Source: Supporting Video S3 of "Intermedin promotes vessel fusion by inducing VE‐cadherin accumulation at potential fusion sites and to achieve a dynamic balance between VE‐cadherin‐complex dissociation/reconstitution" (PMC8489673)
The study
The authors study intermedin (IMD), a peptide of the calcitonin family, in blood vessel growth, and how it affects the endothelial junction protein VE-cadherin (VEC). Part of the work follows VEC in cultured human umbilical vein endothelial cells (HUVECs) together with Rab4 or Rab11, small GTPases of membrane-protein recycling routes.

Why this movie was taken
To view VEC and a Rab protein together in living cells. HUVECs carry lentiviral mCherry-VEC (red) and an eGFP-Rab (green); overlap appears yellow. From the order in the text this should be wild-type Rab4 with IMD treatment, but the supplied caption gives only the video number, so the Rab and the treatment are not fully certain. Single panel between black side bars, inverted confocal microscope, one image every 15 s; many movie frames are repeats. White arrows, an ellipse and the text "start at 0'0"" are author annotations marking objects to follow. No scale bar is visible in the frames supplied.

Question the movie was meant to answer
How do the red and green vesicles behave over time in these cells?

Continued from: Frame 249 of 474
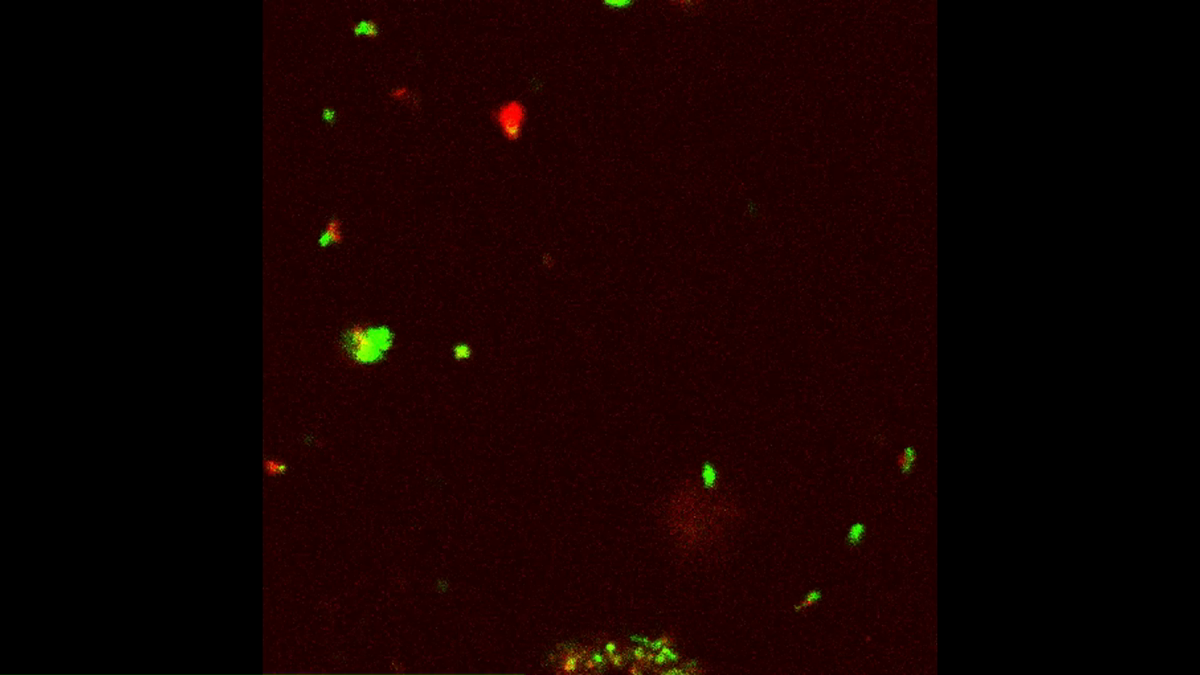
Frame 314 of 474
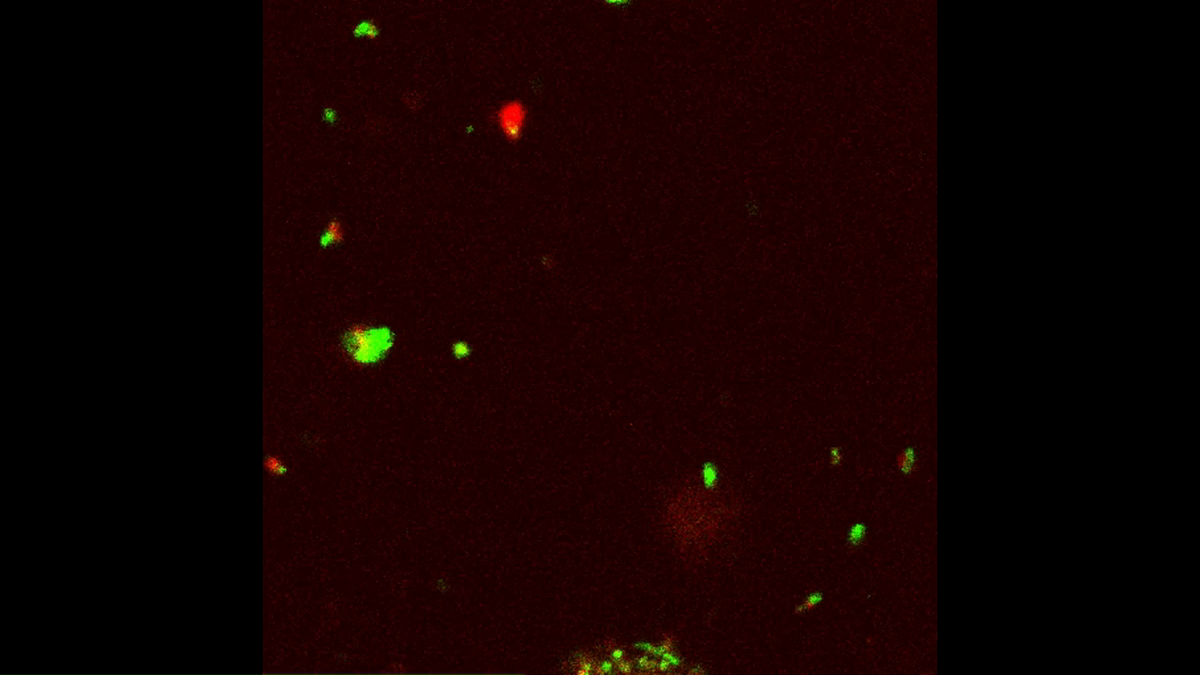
The marked VEC–Rab carrier makes a sustained run, probably motor-driven, carrying VEC farther from the upper cluster. Over about a minute it advances one way in four similar steps, then slows and turns among other Rab vesicles. Rab reappears in the next image and stays with VEC for six in a row, changing sides, so the earlier gap probably was a turned or defocused domain, not Rab loss. Both signals then vanish together; a faint, mainly VEC haze is next seen partly back along the path, so the carrier probably left the optical plane, and delivery to the membrane is not shown.

A much smaller VEC–Rab carrier makes the fastest run so far. It appears near the large mixed compartment, skirts the stationary VEC–Rab pair without visible fusion and nears the edge of view over six images, covering more than twice the marked carrier's distance in the same time. Both markers are faint but stay together, so motor transport of VEC with Rab fits well.

A tiny Rab vesicle appears beside the VEC-rich compartment and lies clear of it two images later. It could have budded, but a passing vesicle fits equally well and it carries no clear VEC. The first isolated carrier remains a compact mixed spot, jittering without docking, while the larger mixed endosomes hardly move.

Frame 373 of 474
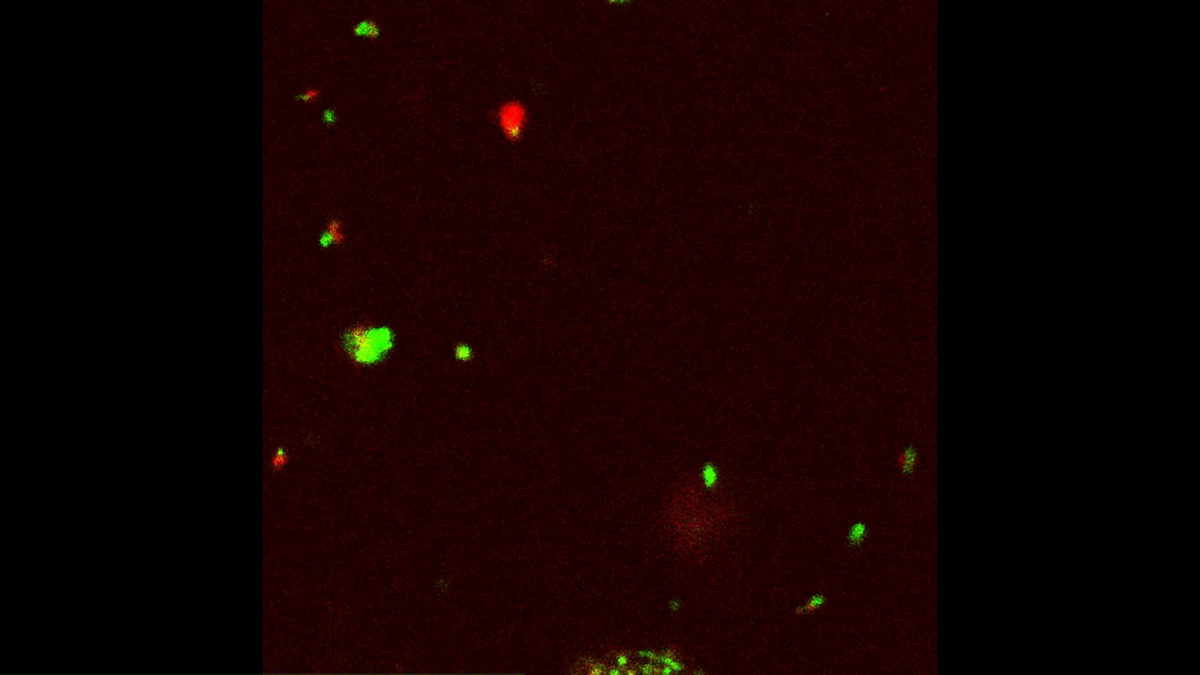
The marked VEC–Rab carrier has probably come back into focus and gone on travelling, which fits its earlier loss being movement in depth rather than delivery. A faint VEC haze sharpens over two images near the stationary Rab vesicle, then resolves into a VEC–Rab pair that stays together for four images while its domains swap sides. It approaches and touches that Rab vesicle, then appears beyond it one image later. The Rab vesicle keeps its place and brightness, so the two did not visibly fuse. The carrier's Rab signal is thinner afterward, but tilt or motion explains this as well as brief exchange. The longer last step hints at renewed motor transport.

The tiny Rab vesicle moves farther from the VEC-rich compartment, then disappears, leaving its origin unresolved. A small VEC–Rab pair near the lower Rab vesicles also loses both signals together. The VEC-rich vesicle at the edge still keeps its shifting Rab patch, and the first isolated carrier only jitters, its markers mixed.

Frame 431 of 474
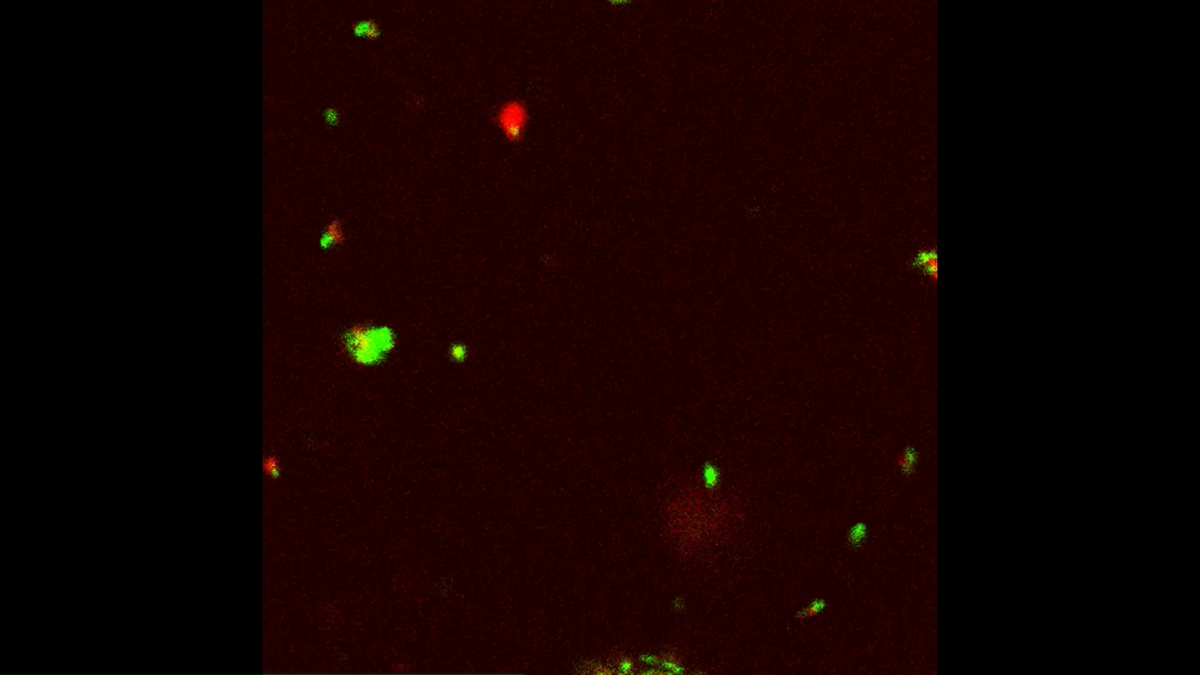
The marked VEC–Rab carrier travels on until it leaves the imaged field with both markers still together. It fades to a faint VEC haze, returns one image later as a compact pair a short step farther along, and in the following image straddles the edge of view, VEC still beside Rab, before it is gone. Its disappearance therefore most likely reflects movement out of view, not delivery to the membrane, and its destination remains unknown.

On the opposite side, a larger VEC–Rab endosome comes into view, first as a faint haze and then sharply over about three images, and largely stalls. Several Rab patches border its VEC and change arrangement between images, as might happen if a multidomain endosome turns or reshapes, though a tight group of vesicles would look similar. No patch visibly pinches off carrying VEC, so sorting remains unproven.

The VEC-rich vesicle at the edge shifts outward while its Rab patch moves from one side to the other, still attached. The first isolated carrier stays mixed and only jitters, and the large endosomes hold still.

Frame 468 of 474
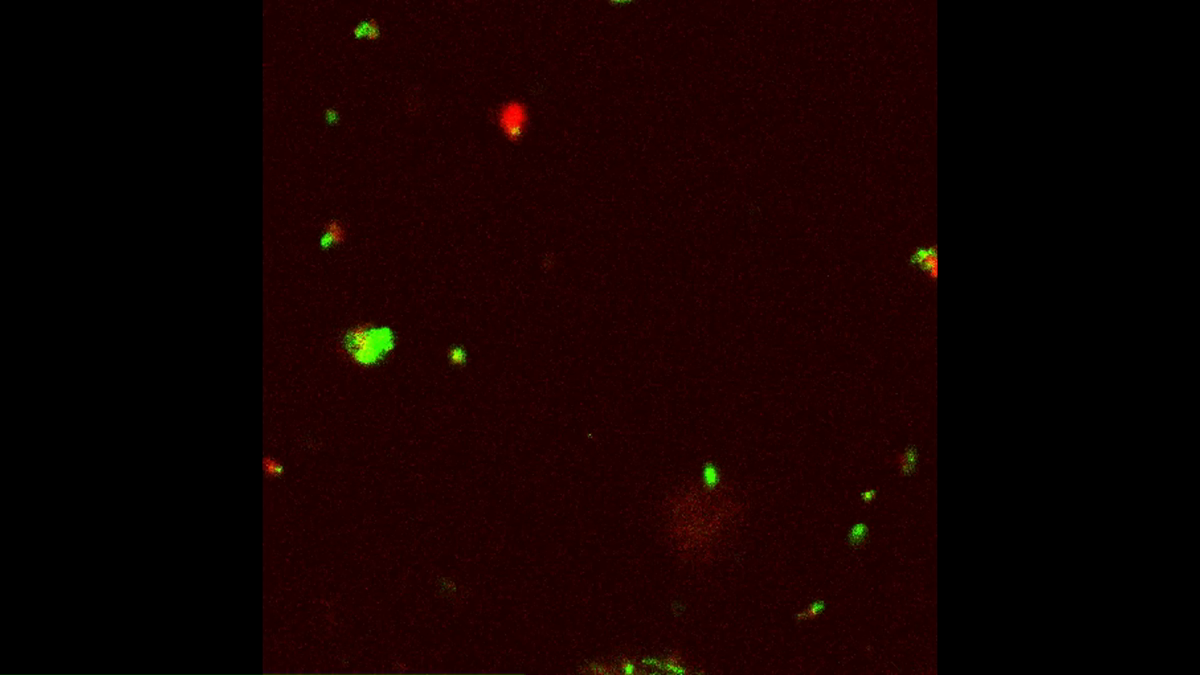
A new small VEC–Rab carrier becomes visible among the Rab-bearing vesicles near the lower edge. It is first a faint mixed spot, absent one image later, then returns slightly farther away and sharpens with both markers overlapping. Movement through the optical plane is the likeliest reason. It first appears near a larger VEC–Rab endosome, so budding is possible, but no neck or bridge joins them. Its small backward step gives no evidence of directed transport, and the gap leaves its identity uncertain.

The vesicle at the opposite edge keeps its Rab patch, which swings around the VEC-rich body again, while the multidomain endosome exposes slightly more VEC without visibly releasing a carrier. The first isolated carrier still only jitters, and the large endosomes stay put.

Near the movie's end, repeated joint movement and lasting association support VEC occupying Rab-positive endosomes. They do not show return to the membrane, and without a comparison cell they cannot reveal what IMD changes.

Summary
These HUVECs hold internalised VEC in endosomes, where cargo can be recycled or sent for degradation. At 0'0" (frame 1), VEC and the eGFP-Rab (probably Rab4) mix in two perinuclear-looking clusters and share peripheral carriers, often as adjacent domains. From frame 22, the small arrowed carrier moves as a unit, loses and regains focus, and approaches the large mixed endosome by frame 183. Soon afterwards its markers merge and it becomes confined, its steps falling about fivefold, without visibly docking.

A second carrier, marked at frame 183 as mainly VEC, shows clear Rab beside VEC before frame 249, and may have carried Rab from the start. It makes a sustained run before frame 314, reappears by 373, and leaves the field with both markers together near frame 400. A tiny VEC–Rab carrier makes a faster run before frame 314. Larger endosomes barely move, while both clusters slip from view, the upper one in an abrupt lurch near frame 227. By frame 468 mixed carriers still come into focus. Times are uncertain: the 61 distinct images span about 15 minutes at 15 seconds each, but the printed 3'45" at frame 183 would fall at 5'45" on that count. Identities across focus gaps are inferred.

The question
Partly answered. VEC and Rab vesicles often associate for minutes, and small carriers move with both markers, usually wandering with occasional directed runs, probably motor-driven. The marked carrier (frames 249–400) and the tiny fast one (before 314) show directed movement best; the first carrier (frames 22–183) shows joint travel, but its steps could also be diffusion. Joint loss and return of signal also fits shared or tethered carriers. Larger compartments remain nearly stationary throughout. Some structures stay mainly VEC or mainly Rab, so association is incomplete. No fusion, budding or delivery to the membrane is clearly visible. With 15-second sampling, one plane, an uncertain Rab and no comparison cell, the movie cannot show completed recycling or an IMD effect.

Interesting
1. VEC and Rab often stay side by side rather than mixing. The left-hand pair near the large mixed endosome keeps nearly the same spacing and orientation in frames 1–468. This could mean stable membrane domains or tethered endosomes (moderate confidence). Simultaneous two-channel super-resolution or correlative electron microscopy would distinguish them.

2. One large VEC-rich compartment shows only a small overlapping patch and hardly changes. It could be a late endosome or lysosome, where acid-resistant mCherry persists, or an overexpression store (low confidence). LAMP1 labelling, lysosomal inhibition and endogenous VEC staining would test this.

3. The two clusters withdraw in opposite directions while vesicles between them stay put (frames 1, 183, 314). The lower one creeps; the upper one creeps, then lurches away in one step (between frames 222 and 230), with small Rab vesicles accelerating behind it. Stage drift cannot explain that (fairly confident); retracting or contracting regions of one or two cells may, with focus change contributing (low confidence). Nuclear and membrane labels, z-stacks, and microtubule or myosin inhibition would separate these causes.

